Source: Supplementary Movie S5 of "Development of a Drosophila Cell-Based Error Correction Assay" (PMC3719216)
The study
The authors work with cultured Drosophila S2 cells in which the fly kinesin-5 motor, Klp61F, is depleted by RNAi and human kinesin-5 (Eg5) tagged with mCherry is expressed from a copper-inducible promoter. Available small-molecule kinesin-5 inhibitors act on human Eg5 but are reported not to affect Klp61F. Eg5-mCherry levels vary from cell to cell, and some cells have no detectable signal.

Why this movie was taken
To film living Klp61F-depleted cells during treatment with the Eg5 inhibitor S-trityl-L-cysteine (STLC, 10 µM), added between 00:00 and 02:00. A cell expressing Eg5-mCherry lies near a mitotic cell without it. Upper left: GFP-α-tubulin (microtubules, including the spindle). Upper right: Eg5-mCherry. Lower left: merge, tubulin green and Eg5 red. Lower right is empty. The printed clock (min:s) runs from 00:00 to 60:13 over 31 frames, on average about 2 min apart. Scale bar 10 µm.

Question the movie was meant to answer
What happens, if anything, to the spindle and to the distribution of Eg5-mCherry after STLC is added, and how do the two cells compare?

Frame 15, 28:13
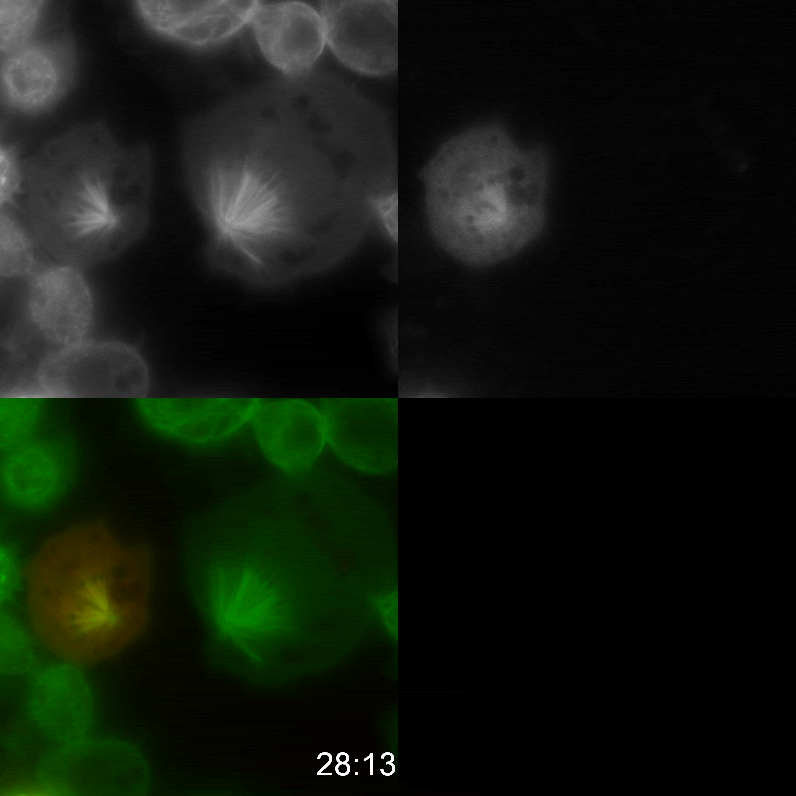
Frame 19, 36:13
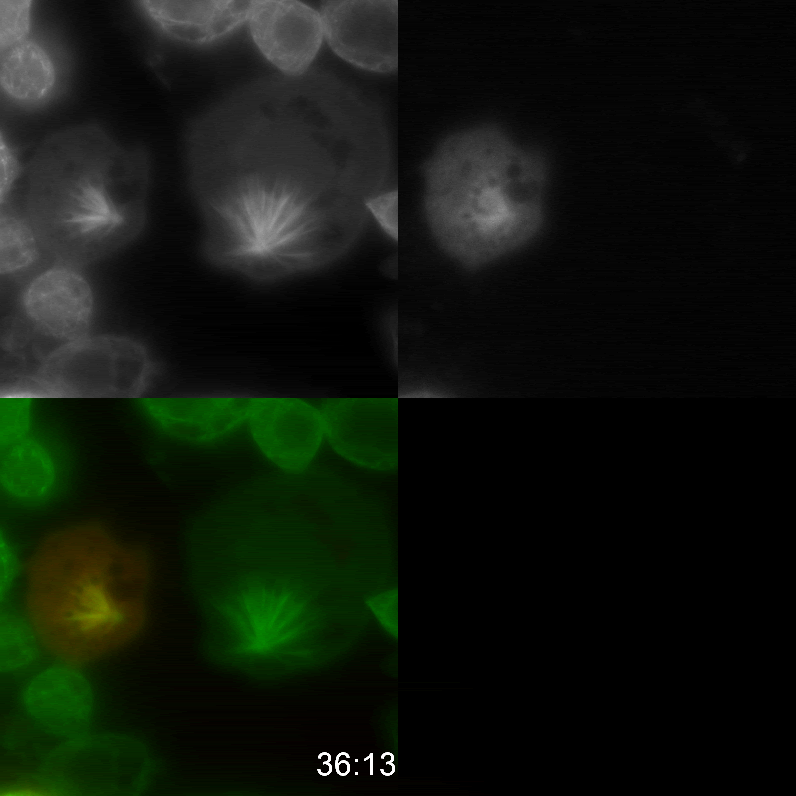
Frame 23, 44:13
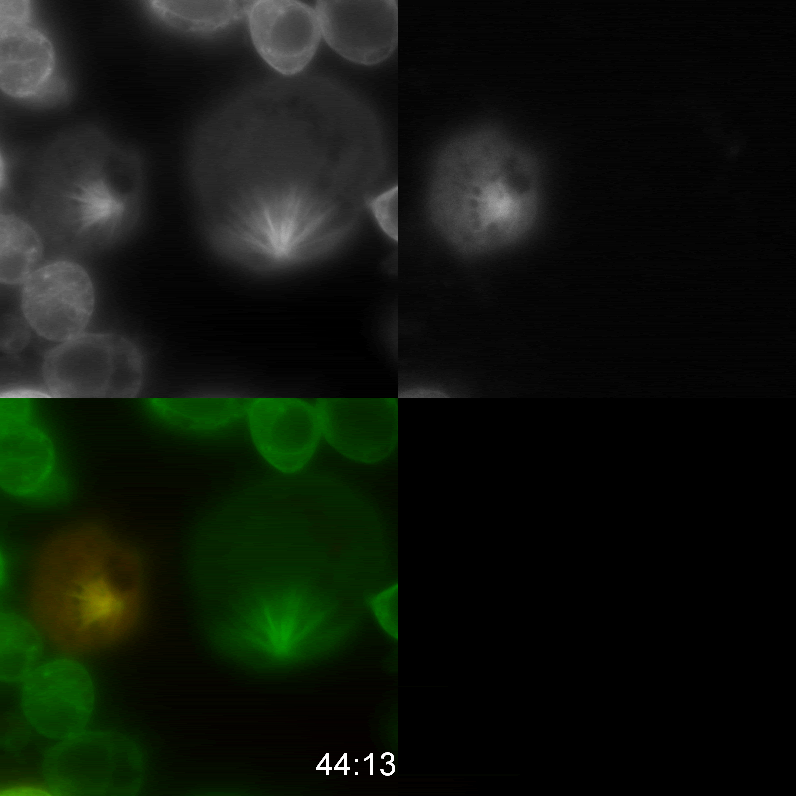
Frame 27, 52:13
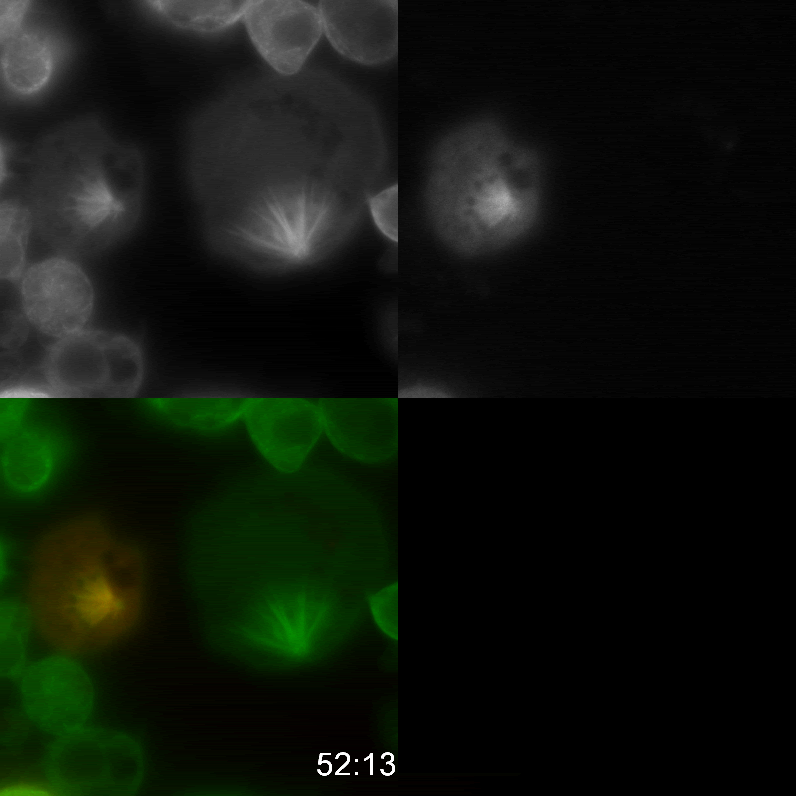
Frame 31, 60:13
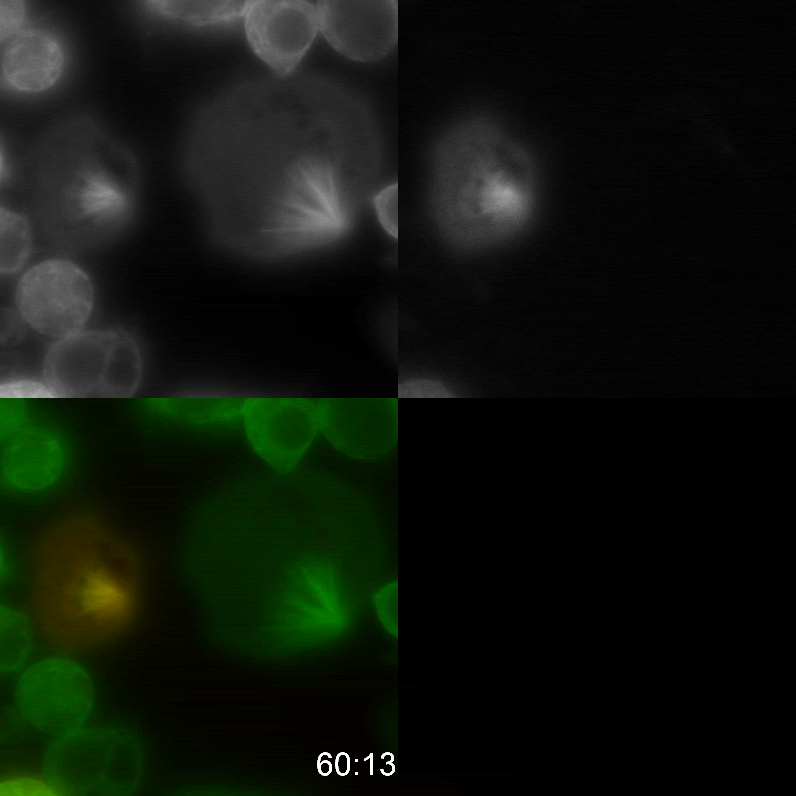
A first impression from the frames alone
The monopole travels along the cortex in one consistent direction, in two fast phases separated by a slow one. Seen: the single focus moves to the lower cortex, then follows it across the cell, with the fan swinging to keep facing the interior. The notes estimate about 14 µm net displacement, fast at 28:13-36:13 and 52:13-60:13. It does not visibly reverse along the cortex. Inference: random pivoting should reverse, so a persistent cue or self-reinforcing asymmetry is likely, such as cortical dynein pulling or pushing by trailing bundles. No detectable Eg5 is needed, although residual Klp61F is unknown.

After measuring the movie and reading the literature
A one-poled spindle sweeps around its cell
In one fly cell treated to remove its spindle-separating motor, the single spindle pole first drifts one way, then turns back and sweeps about a quarter of the way round the cell near its edge; what drives it was not tested.

What drives this movement cannot be tested here: no cortical or motor marker, no perturbation, one cell. The only proxy I could run, microtubule asymmetry against speed, does not support pulling from the front.

The movement itself is real. The large cell without detectable Eg5 keeps a single pole for the whole hour. Tracking that pole shows that from 28:13 to 60:13 it sweeps 86° around the lower part of the cell, 15.6 µm in the image and 16.7 µm relative to the cell, at 4.2, then 1.3, then 3.7° per minute. Neighbouring cells shift by less than 2 µm and far-side granules end within 3.5° of their start, so the cell did not turn as a whole. Granules beside the fan move with it by about 50° and 22°, which suggests that the spindle displaces nearby cytoplasm.

The "one consistent direction" holds only for the chosen window. In the first 26 minutes the pole moved about 19° the other way, so the sweep begins at a reversal. Steps are strongly autocorrelated (0.59), and one trajectory cannot separate a cue from persistent wandering.

One event suggests a trigger. In frames 11-16 a bundle apart from the fan points at the lower cortex and swings from 81° to 35° (visible), beginning before the pole reverses at frames 14-15. But it hardly swings in the interval of reversal itself, its identity between frames is unproven, and its measured tip probably overshoots to the cell edge. Over the whole movie a forward-tilted fan goes with slower forward motion (rho -0.46, p=0.010); within frames 14-31 leading-minus-trailing signal has no clear relation to speed (rho 0.33, p=0.19), and in the second fast phase the trailing side is brighter. The leading-bundle idea covers at most one of two fast phases.

The sweep was seen in one of three monopoles. The neighbouring collapsed monopole moved 2.5 µm, net -23.5° in the same sense; the one in Movie S6 stays at one edge by eye. Bipolar spindles in Movies S3 and S4 largely keep their axis.

The paper uses this cell only as a monopolar comparison; Fig. 3E ends at 30:13, as the sweep begins. All six figures and the primer supplement were viewed, but the Discussion only by keyword. The nearest opened work, PMC6037482, already shows cortical dynein-NuMA displacing bipolar human spindles. What is left is a description of one fly monopole. I judge ordinary cortical pulling the likeliest cause, at about 45%, with undirected wandering at 30%.

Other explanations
1. Persistent wandering near the edge without a special cue, about 30%. For: reversal, n=1, autocorrelation 0.59, 0 of 2 other monopoles sweep. Against: 17 same-sign steps. Not excluded.
2. Pushing by trailing bundles, about 12%. For: trailing side brighter and fan tilted backward about 9-13° in frames 24-31; negative correlation above. Against: backward tilt is equally expected from drag; phase 1 has an early leading bundle.
3. Cytoplasmic flow or cell-shape change carrying the spindle, about 10%. For: near granules co-move, lower-left edge ruffles. Against: far granules do not circulate, near ones move less than the pole (50° and 22° versus 86°).
4. Whole-cell rotation, drift or tracking error, under 3%: excluded as the main cause.
5. STLC or medium-exchange effect on this cell, low: Klp61F reported insensitive, reversal about 25 min after addition; but no untreated monopole was available.

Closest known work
Nearest opened: PMC6037482 (keyword passages): cortical dynein-dynactin-NuMA pulls human bipolar spindles across the cell by dynein motility on astral microtubules, even with depolymerisation inhibited. Same kind of displacement; differs in organism, bipolarity and induced recruitment. What is left as new: only the description of one fly monopole reversing and then sweeping about 86° near the edge; no new mechanism.
Also opened: PMC6599018, HeLa metaphase spindles oscillate extensively with excess cortical NuMA/dynein; bipolar. PMC7759381, organelles co-move with asters in frog extract, like the near granules here. PMC3719216, the source; sweep not described.
Abstract only: PMC3983083 (yeast astral pivoting) and PMC2924899 (worm cortical pulling sites), a check.
Ten searches returned no paper tracking a kinesin-5-depleted monopole along the cortex; older or non-open work could not be searched.

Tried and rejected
Whole-cell rotation: rejected by far granules. Stage drift: too small. Leading asymmetry as predictor of speed: not supported, and negative over all frames (rho -0.46, p=0.010 for fan axis; -0.36, p=0.052; +0.33, p=0.19 in frames 14+). Sideways sliding of a bundle of constant length: withdrawn, tip detection overshoots (a check versus). Movie S6 tracking: erratic, not used. First drift script errored. Drift before frame 15 hit the search limit of 14 px in frame 1 and is not quantified. Granule at about 257°, radius 89 px: probably the upper neighbour's contact, ignored.

